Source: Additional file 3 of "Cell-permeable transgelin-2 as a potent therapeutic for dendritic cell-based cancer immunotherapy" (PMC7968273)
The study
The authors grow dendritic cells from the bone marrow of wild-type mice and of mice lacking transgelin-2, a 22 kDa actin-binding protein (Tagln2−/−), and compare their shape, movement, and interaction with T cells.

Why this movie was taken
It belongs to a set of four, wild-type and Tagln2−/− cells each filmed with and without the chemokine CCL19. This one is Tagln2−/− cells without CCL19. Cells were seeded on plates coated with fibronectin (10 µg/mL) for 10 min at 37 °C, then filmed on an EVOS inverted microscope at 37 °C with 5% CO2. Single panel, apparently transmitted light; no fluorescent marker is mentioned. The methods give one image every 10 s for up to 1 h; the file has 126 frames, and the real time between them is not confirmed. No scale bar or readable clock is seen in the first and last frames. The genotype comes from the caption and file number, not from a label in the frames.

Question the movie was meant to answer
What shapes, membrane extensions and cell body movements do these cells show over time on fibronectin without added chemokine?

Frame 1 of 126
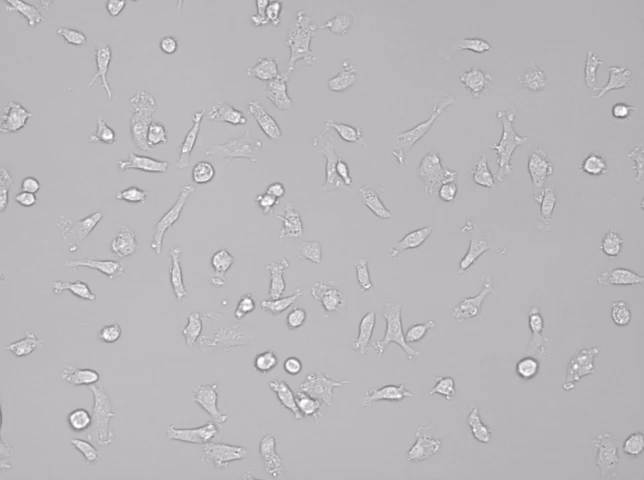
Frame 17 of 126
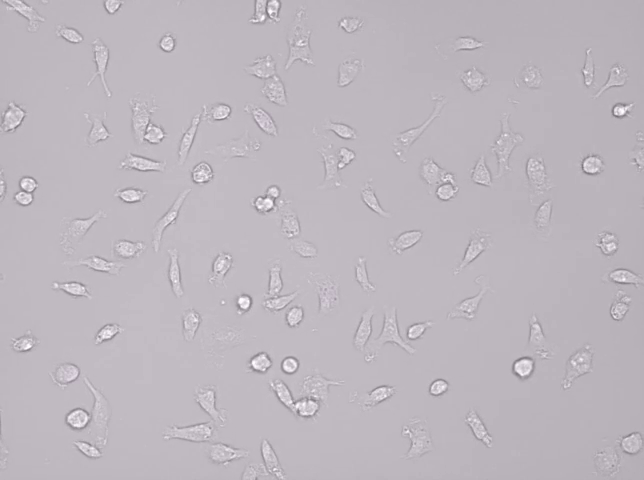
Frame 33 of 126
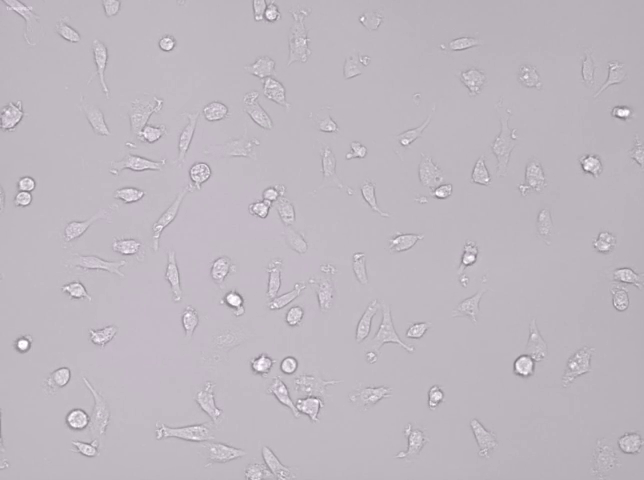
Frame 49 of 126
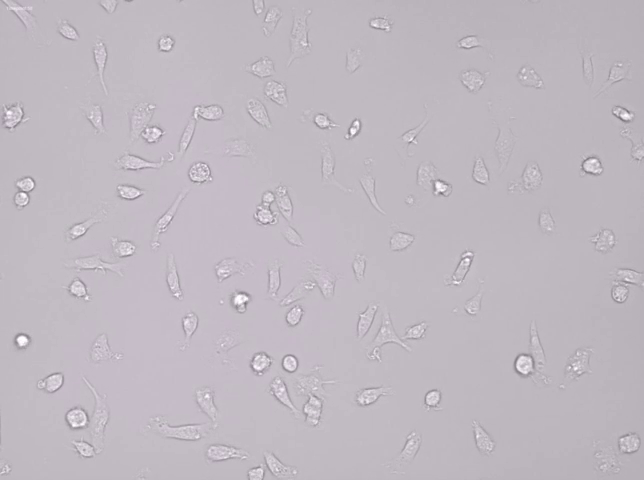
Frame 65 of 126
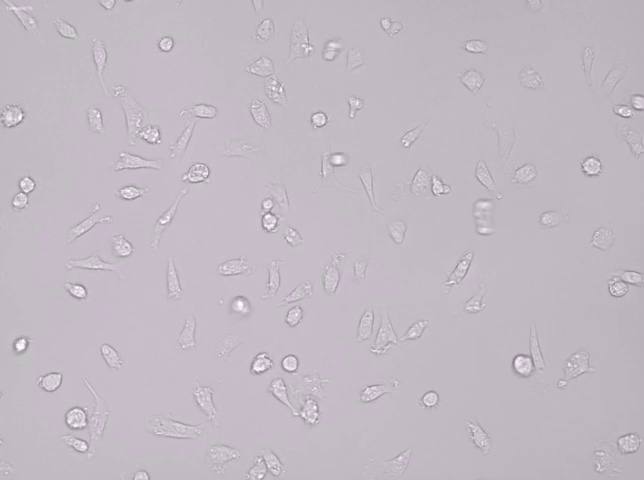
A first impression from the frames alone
A joined pair moves together across the fibronectin, with the larger partner leading and the small round body trailing. Seen: both members end roughly two or more small-cell diameters from where they began, moving steadily in one direction, while an inert round cell lower in the same close-up stays put, so this is not stage drift. The larger member lobes and ruffles; the small one stays smooth. A neck appears between them around frames 72-93, and by frames 104-126 they look like a round body inside one end of an elongated envelope. The notes do not describe this pair. Inference: one motile cell may be towing a partner (incomplete division, a bound dying cell, early engulfment), or the small body may be a large uropod-like knob of the same cell. A stationary doublet at the far left of the whole field shows that being paired does not by itself produce movement.

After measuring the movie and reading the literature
A moving cell trails a small round body
In one film of mouse dendritic cells, a single ruffling cell (1 event) crawls about three small-cell widths across the plate with a small, smooth, round body attached to its rear throughout, but the film cannot show whether that body is a second cell, a dying cell or part of the same cell.

What cannot be settled comes first: no dye, death marker or z-stack exists for this film, so whether the small body is a second cell, and why it moves, is untested. Everything below rests on one pair.

The first reader was right that the pair moves as a unit. A ruffling cell and a smaller smooth body stay in contact in 126 of 126 frames and end 46 and 39 px from their start, about three to four small-body diameters. Round reference cells moved about 1 px and the far-left doublet about 3 px, so drift does not explain it. The small body's path is nearly straight and heads towards the larger partner, which is in front.

Three details need correction. A neck is open by about frame 30. It is broad and carries ruffles. The round body seen late inside a sheath is the large cell itself at the front; the small body remains a cap at the rear. Centre separation grows from 14.5 to 20 px, which argues against engulfment.

The simplest reading is a crawling cell dragging an inactive one stuck to its rear, at about 55%. A dark line divides body from neck early. It fades in raw grey values but not relative to the body's own rim, a measure that may catch other lines. The late smooth teardrop outline keeps a single cell with a rear knob possible, and a late division less so. Velocity lags did not show clear pulling, and apparent shrinkage is confounded by falling contrast.

Of 129 stable pairs in four films, four co-moved; only this one is a true trailing body on inspection. A copy of this pair placed in the other films was found 18 of 18 times, so a similar-looking pair would probably have been seen. A second candidate in this film moved mostly before contact. This is one event, and it says nothing about transgelin-2.

The paper's Fig. 3b and text describe single-cell shapes, not pairs. Fig. 8a and the supplement are other experiments. Incidentally, Additional file 2 is captioned WT without CCL19 while its frames read 'TagIn2 KO DCs on FN + CCL19', so conditions of this unlabelled film are uncertain.

Dragging of bound dead cells is known in astrocytes (PMC3312890). What is left is a single crawling example with an unidentified cargo: a real but ordinary event.

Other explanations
(1) One cell with a large uropod-like rear knob, about 25%. For: broad neck, teardrop outline at frames 94-126, knob always at the rear, diameter tending to fall. Against: knob starts as wide and bright as the main body, with a dark boundary, and is not reabsorbed in the film.
(2) Late or incomplete cell division, about 12%. For: two touching bright bodies of similar size at frame 1 that move apart with a neck. Against: only one ruffles or spreads, neck is broad, no division seen; a midbody could not be resolved.
(3) Early engulfment of a dying cell, about 7%. For: sheath reaches the small body and its radius falls. Against: separation rises from 14.5 to 20 px and it is never seen enclosed.
(4) Drift, chance neighbours or swapped cells, about 1%: contradicted by continuous tracks and still reference cells.

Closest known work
Nearest opened: PMC3312890 (opened): astrocytes adhere to dead cells and drag them to the cell body before ingestion, many first only attached. Same: a live cell moves an attached inert round cell. Differs: astrocytes do not migrate, corpses are drawn inward, death is shown. Left as new: at most a crawling dendritic-lineage cell keeping a round body at its rear for a whole 126-frame film, n=1, identity of the body unknown.
PMC7262594 (opened): fly macrophages envelop corpses or draw them in with filopods; uptake is not seen here.
PMC7612538 (opened): fly macrophages keep basal motility with corpse burden; those corpses are internalised.
PMC12456409 (opened): dendritic cells with failing uropod retraction after galectin-9 loss; relevant to the knob rival, but 3D collagen and another gene.
PMC4669813, PMC3728300, PMC4669715 (openings only, not opened): apoptotic-cell tethering.
Title-and-abstract searches found no exact match; weak evidence of absence.

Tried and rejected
Stage drift: rejected. First template tracker slid off both bodies; replaced and checked by eye. Engulfment by falling separation: the opposite found. Velocity-lag test of towing: inconclusive. Shrinkage as a sign of death: confounded by falling contrast. Fading of the dividing line as a sign of one cell: not seen after scaling to rim contrast, though the measure is imperfect. Possible second pair in the main film at (316,621): the round cell had already moved about 24 px by frame 51, before or around contact, and only about 13 px afterwards; not a tow. Other candidates inspected and rejected.

